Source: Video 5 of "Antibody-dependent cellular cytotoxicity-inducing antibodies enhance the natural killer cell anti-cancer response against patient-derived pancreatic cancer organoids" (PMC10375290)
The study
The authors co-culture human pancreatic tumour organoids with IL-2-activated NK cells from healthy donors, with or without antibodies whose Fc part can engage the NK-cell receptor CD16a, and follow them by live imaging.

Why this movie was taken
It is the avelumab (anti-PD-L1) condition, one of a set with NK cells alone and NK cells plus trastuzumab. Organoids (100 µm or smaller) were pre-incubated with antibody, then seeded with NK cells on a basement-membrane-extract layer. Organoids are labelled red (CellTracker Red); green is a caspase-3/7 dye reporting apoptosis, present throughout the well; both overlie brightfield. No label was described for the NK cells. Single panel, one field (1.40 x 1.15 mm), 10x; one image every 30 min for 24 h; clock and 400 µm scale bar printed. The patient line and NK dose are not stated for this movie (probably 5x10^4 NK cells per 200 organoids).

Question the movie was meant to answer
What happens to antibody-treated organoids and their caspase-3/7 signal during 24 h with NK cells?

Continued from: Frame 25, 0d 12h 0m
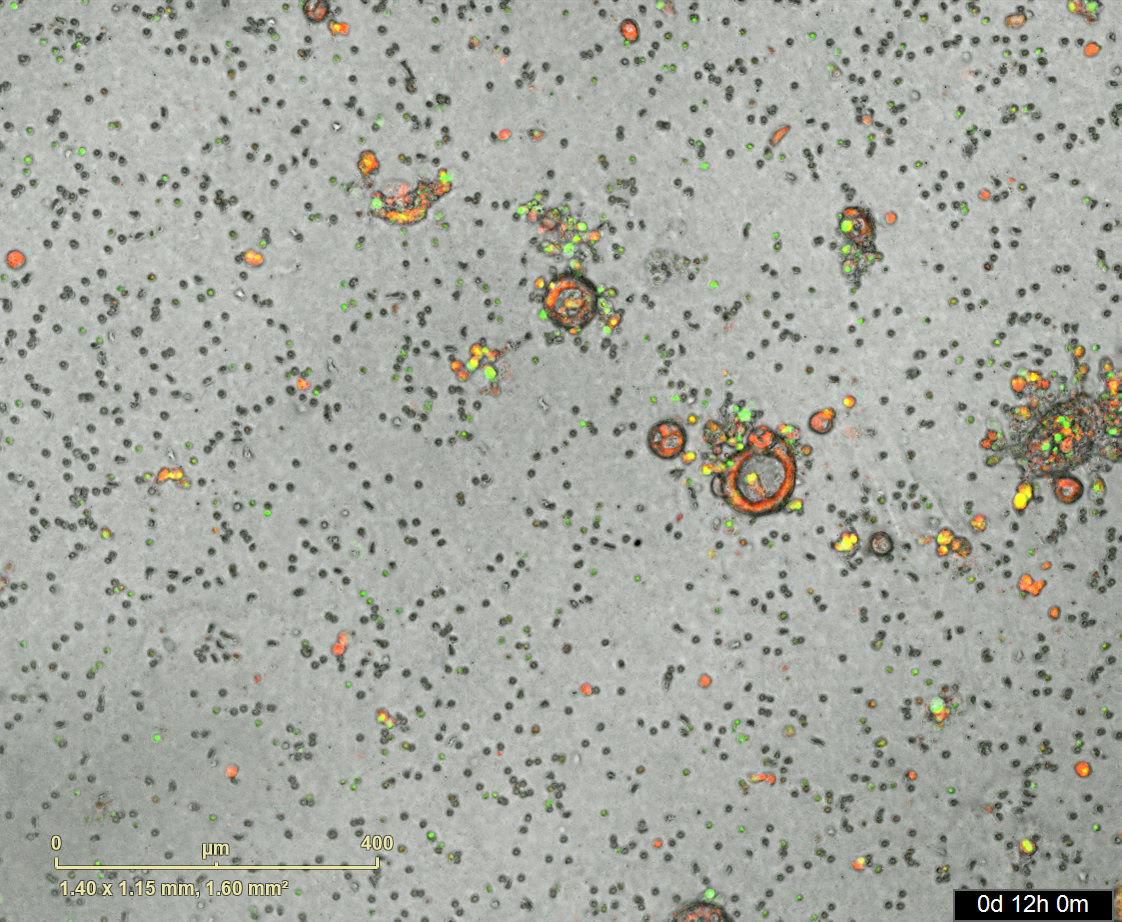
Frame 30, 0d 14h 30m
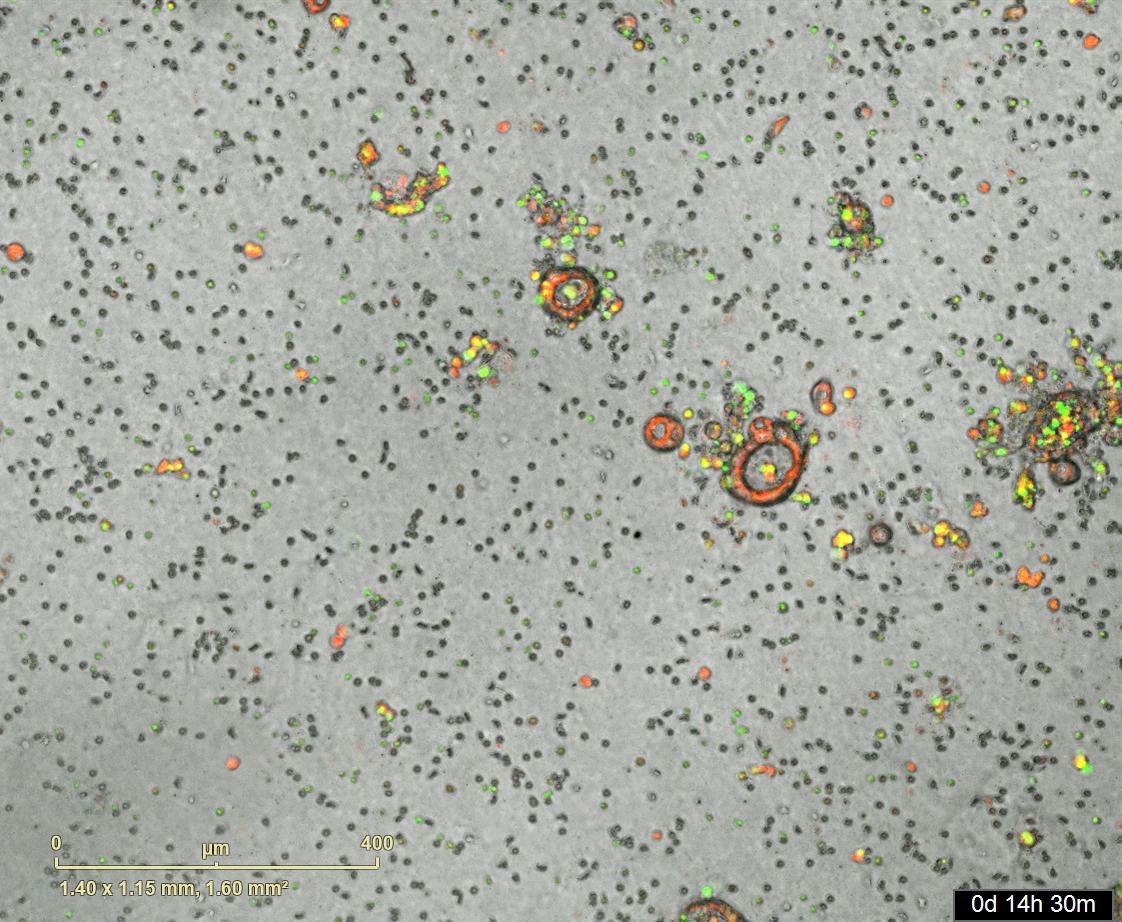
Tumour organoids are still being lost one by one, mostly through caspase-positive breakup. The small smooth organoid near the upper edge loses its even wall from 13h and breaks into patchy pieces, with a caspase-positive body at its edge and a shed tracker-positive cell. A lone tracker-positive cell toward the lower right turns caspase-positive at about 14h. Both are consistent with granzyme-driven apoptosis.

The round body beneath the right-edge mass shows less tracker after 12h 30m without gaining caspase signal, but it keeps a smooth, sharp outline. Its tracker also dimmed from 5h to 7h 30m and then recovered, so rotation or a change of height explains the dimming better than leaky membranes.

The contracted organoid becomes surrounded by small cells and caspase-positive bodies as its tracker fades, while the right-edge mass gathers more apoptotic signal in its core and draws back into an oval outline.

The largest central organoid still holds its seal, stretching to about 110 µm along its long axis. The upper central organoid again shows a clear ring and lumen, now holding a caspase-positive body, so its suspected leak did not progress to breakdown. Both epithelia probably survive by expelling dying cells.

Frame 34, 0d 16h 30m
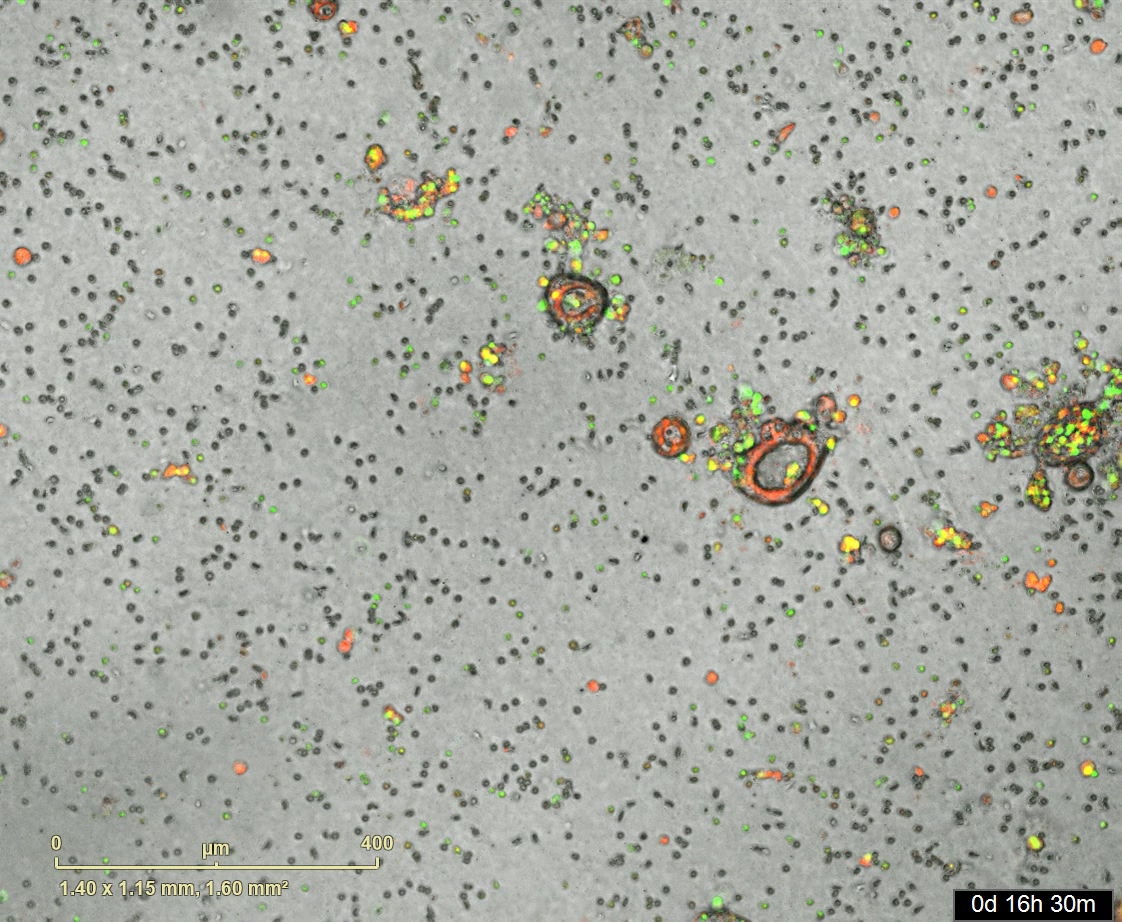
Tumour tissue that had been under attack for hours is losing its outer cells, while the best-sealed cyst still holds. The contracted organoid keeps a crisp, rounded outline until 16h, then by 16h 30m its edge loosens into small cells, debris and caspase-positive bodies, leaving a compact core that still carries some tracker. Adhesion has probably failed first at the surface, where NK cells can reach. The small oval organoid beside the largest cyst loses its hollow shape over the same half hour and becomes a paler, compact body near the cyst's flank; collapse or rotation could explain this, as it has little caspase signal.

The right-edge mass is meanwhile more compact than at 12h: a continuous dark edge closes around a core packed with caspase-positive bodies, with fewer loose strands. Its remaining cells may be tightening around the dead ones.

The upper central organoid narrows its lumen again from 15h, so its seal remains unstable. The largest cyst stays open and smooth-walled, while caspase-positive material in its lumen becomes elongated, fitting continued retention of shed dying cells. The round body beneath the right-edge mass keeps a sharp outline and no caspase signal, so it still looks like a small intact organoid.

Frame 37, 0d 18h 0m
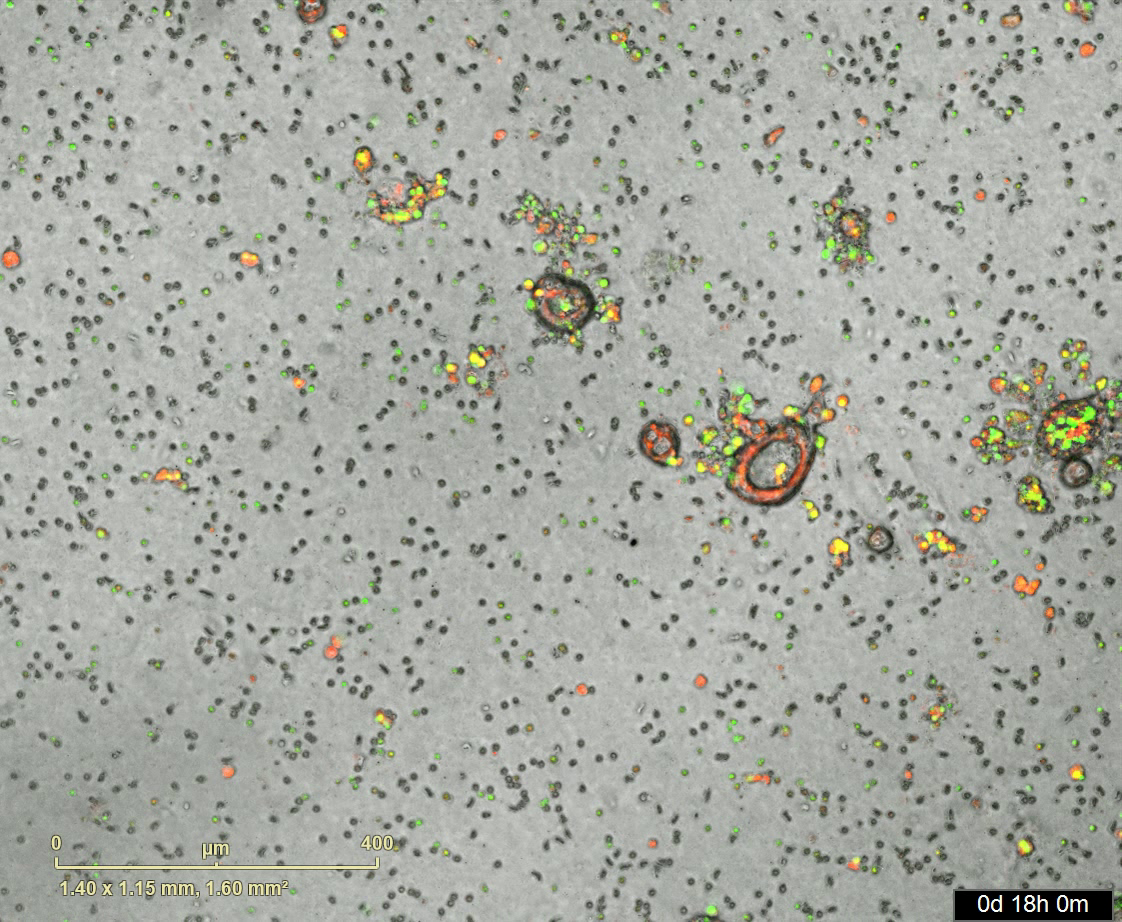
Apoptosis across the field has stopped rising: caspase-positive area grew about sevenfold from the start to 16h and has since stayed level. New deaths have therefore become rare or are balanced by loss of old signal. NK cells could be running down their granules, as IL-2-activated NK cells lose perforin and granzyme B during serial killing (PMC1828617) and repeated CD16 triggering lowers perforin release (PMC6122987), or the susceptible tumour cells may be nearly used up.

Tumour cells still come loose at the edges of surviving epithelia. The compact body near the largest cyst's flank breaks up within 30 minutes: by 17h it is an elongated, tracker-positive piece beside smaller rounded bodies, with little caspase-3/7 signal. Lost adhesion, perhaps after NK contact, probably precedes caspase activation here, and this favours real breakup over the rotation considered before.

The large cyst keeps its smooth wall, open lumen and retained caspase-positive debris, so losing its neighbours has not breached it. The small ring to its left becomes oval and its tracker patchy by 17h 30m, with a caspase-positive body at its edge. The upper central organoid stays rounded but its wall tracker weakens, from cell damage or a focus shift. The contracted organoid keeps a compact, tracker-positive core among apoptotic bodies.

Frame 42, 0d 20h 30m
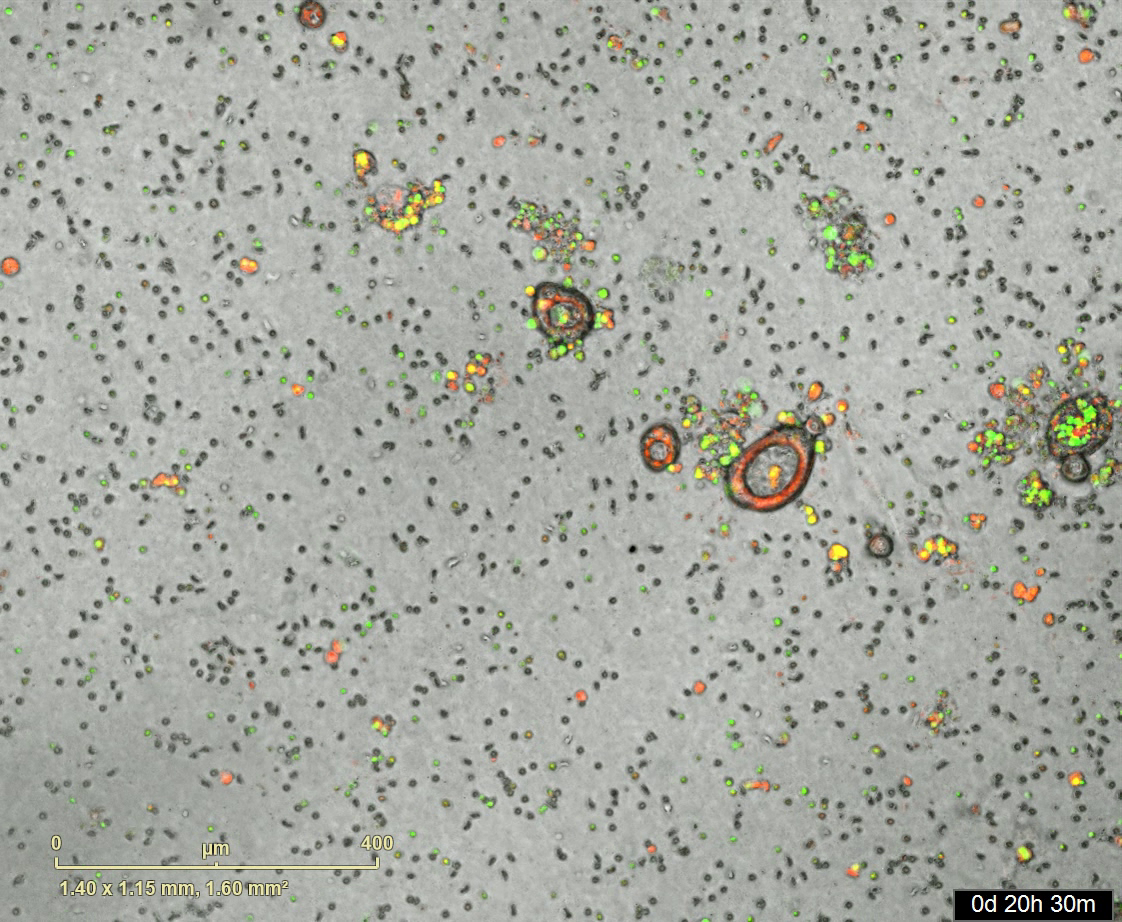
Tumour epithelia are now separating more clearly into survivors that keep or restore their walls and remnants that disintegrate. The small ring left of the largest cyst regains a smooth outline, a continuous tracker-positive wall and a narrow lumen, so its earlier patchiness was not a lasting loss of integrity. The upper central organoid also shows a clearer inner wall around a small lumen despite caspase-positive bodies at its flanks. Surviving cells probably maintain or re-form junctions as dying neighbours are expelled, although focus could sharpen both rings.

The small tracker-positive bud that has sat on the largest cyst's upper wall peels away as a separate ring by 18h 30m and breaks up from 19h 30m, yet the cyst stays sealed around its apoptotic debris. The piece that detached earlier from its other flank persists as one compact tracker-positive body. The core of the contracted organoid shrinks and frays from about 19h 30m but has not vanished.

The right-edge mass keeps intense caspase-3/7 signal inside a smooth dark rim that has been closing since about 17h. A surviving outer layer may be enclosing dead cells, which would make its earlier dismantling incomplete.

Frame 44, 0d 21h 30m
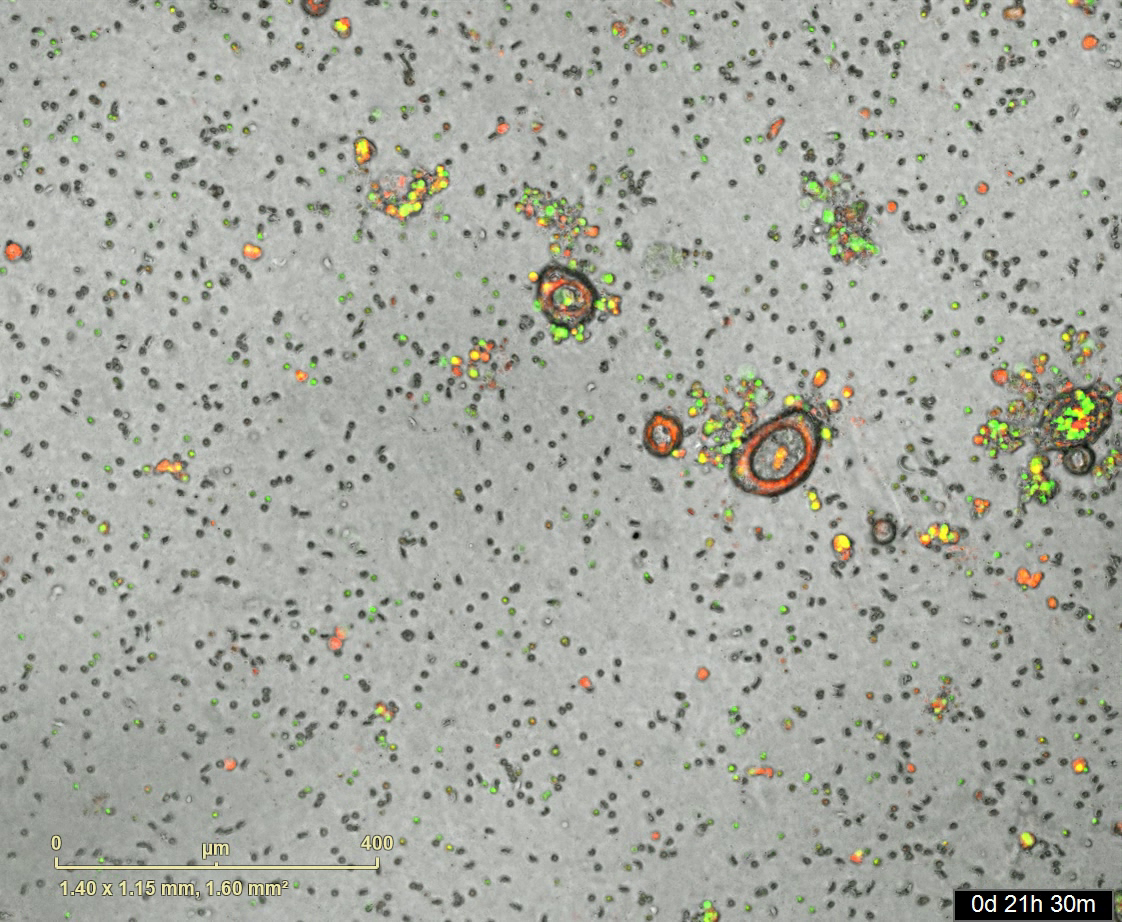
Tumour epithelium largely holds its state over this hour: sealed organoids stay sealed, and the caspase-positive area remains level, so few new cells are dying. The largest cyst keeps a continuous wall, open lumen and retained caspase-positive debris. The upper central organoid also keeps its lumen, with a caspase-positive body inside and others at its flank, fitting continued containment or expulsion of dying cells. The small ring is slightly more compact, too small a change to call a breach.

The right-edge mass keeps its dark outline but is drawn out toward neighbouring debris by 21h 30m, so the layer around its apoptotic core is still soft and shifting. The fragment below its left flank gains rounded caspase-positive and tracker-positive material, probably from further breakup or gathering debris. The contracted organoid's remnant stays disorganised, with no sign of re-forming a wall.

NK cells are neither scarce nor immobile. Their number away from organoids is about what it was at the start, roughly a fifth are now elongated compared with under a tenth at first, and more of them change place between frames. Survival therefore probably reflects limited productive engagement, waning killing capacity or tumour-cell resistance rather than a shortage of NK cells.

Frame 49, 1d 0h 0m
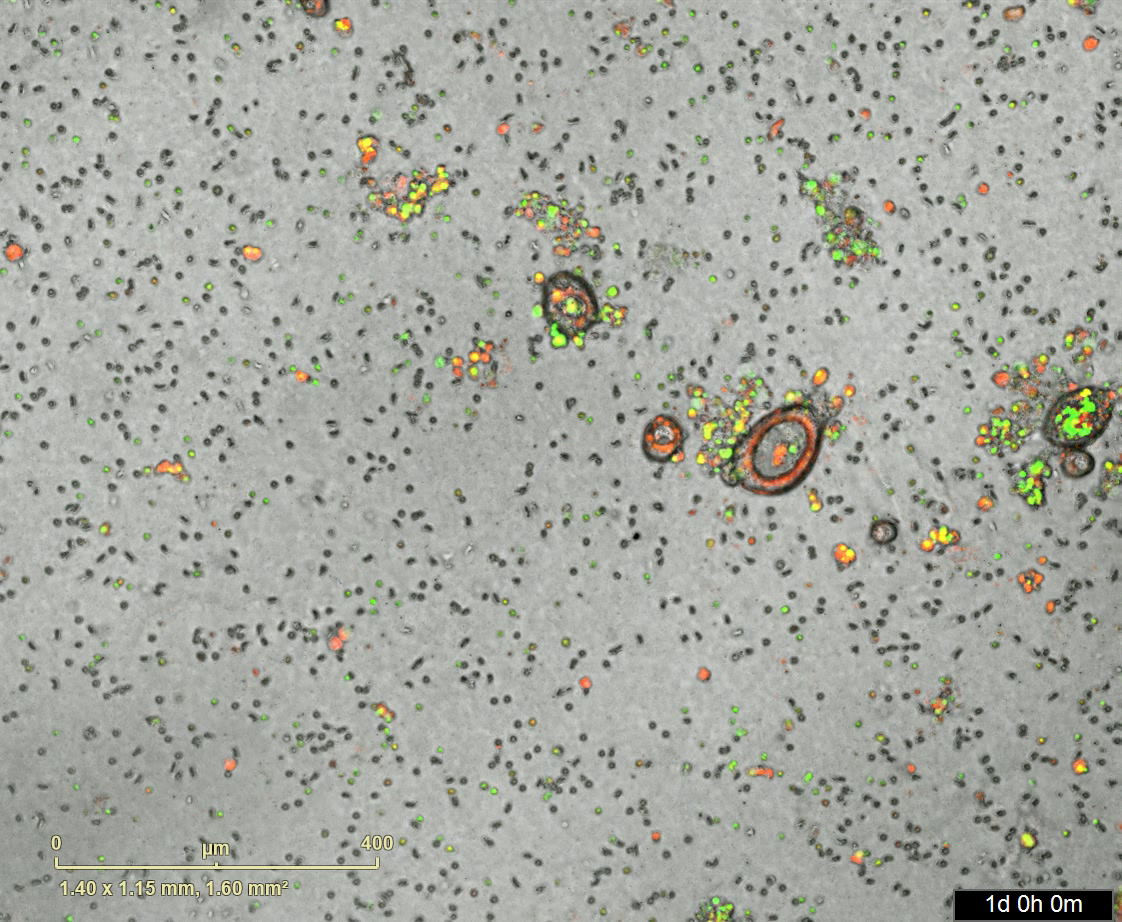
The co-culture ends with a few tumour epithelia still sealed beside dead or dying remnants. The right-edge mass again has a smooth, dark rim from about 23h around a bright, compact caspase-3/7-positive core. This fits a surviving outer layer enclosing dead cells, although the rim carries little tracker and its viability is uncertain. The fragment beneath its flank is mostly caspase-positive as its tracker fades, fitting late apoptosis with leaking membranes. The lower-edge organoid, which collapsed twice, is now a ragged caspase-positive cluster, so its second loss of seal ended in death.

The largest cyst keeps its wall and lumen while a second, small caspase-positive body appears inside from 22h, consistent with continued shedding of dying cells. The small ring to its left, the round body beneath the right-edge mass and the smooth vesicle left by the first tracker-poor organoid also remain sealed and caspase-negative. The upper central organoid becomes more oval and its wall tracker weakens, so its survival is less secure.

Two small tracker-positive bodies nearby become lobed, probably by blebbing or breakup. Killing is therefore incomplete at 24 h, and avelumab's contribution can only be judged against the NK-alone condition.

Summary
NK cells test tumour cells by contact and, when activated, can deliver perforin and granzymes that switch on caspase-3/7. Avelumab could add CD16a signalling, but that is not visible here. At 0h, mostly intact, caspase-negative organoids lie among presumed NK cells that are mostly round and stationary. By 3h30m small organoids scatter into tracker-positive pieces, often before much caspase signal appears. Large cysts deflate between 4h and 5h, yet several reseal and refill by 8h, so surviving cells probably still had working junctions and fluid secretion.

From 8h, losses come one organoid at a time. The right-edge organoid becomes a ragged apoptotic mass by 10h30m, then compacts again within a dark rim from about 17h. The small ring beside the largest cyst is gone by 12h, and the lower-edge organoid collapses a second time at 11h30m and ends as a caspase-positive cluster. The organoid farther up contracts around 8h and is reduced to a small core among apoptotic bodies. Caspase-positive area rises about sevenfold until 16h, then stays level. At 24h the largest cyst, its small left neighbour and two small round bodies remain sealed; the upper central organoid is doubtful.

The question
Partly answered. During 24h with NK cells, many antibody-treated organoids break up, and caspase-3/7 signal rises from scattered spots (0h, 3h30m) to clusters on remnants and at the flanks of survivors (12h), with no further rise after about 16h. The response is uneven: the largest cyst keeps its wall and lumen throughout the later frames, with caspase-positive bodies inside. Some breakup precedes caspase signal, so the dye does not capture all damage. In the organoid-only movie the signal only about doubles, ending at roughly a fifth of the level here, so most apoptosis needs NK cells. In the NK-alone movie it reaches nearly the same level, more slowly and with about a third fewer NK cells in view, so avelumab is not required and any added effect cannot be read from single, unmatched fields. Avelumab without NK cells, an Fc-silent antibody and replicates are still needed.

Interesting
1. *Cysts deflate and refill (4h to 8h).* A cyst without NK cells does the same, shrinking from about 106 to 83 µm and regrowing to 120 µm by 24h, so this is normal organoid behaviour rather than a sign of attack. What may matter is the second collapse of the lower-edge organoid, which came with a dying cell at its wall. Test with a lumen-leak dye, with and without NK cells.

2. *Tumour cells differ in fate at close range.* The largest cyst survives beside dying neighbours (12h to 24h), and some isolated tracker-positive cells stay caspase-negative throughout. This could reflect low PD-L1, inhibitory ligands or few NK contacts; the isolated cells might already be dead. I am fairly sure of the pattern, not the cause. Test with labelled NK cells, a viability dye and PD-L1 and HLA staining mapped to fate.

3. *Apoptosis stops rising at about 16h although NK cells become more elongated and mobile.* Granule loss, CD16a shedding or exhaustion of susceptible targets could explain it. Test by adding fresh NK cells or IL-2 at 16h.

4. *Small caspase-positive spots away from organoids rise about fourfold, mostly without tracker.* They double in the NK-alone movie and do not rise without NK cells, so many are probably dying NK cells. Avelumab can cause NK fratricide when NK cells carry PD-L1 (PMC13144752), but the difference here is between single fields. Test with labelled NK cells alone, with or without avelumab.

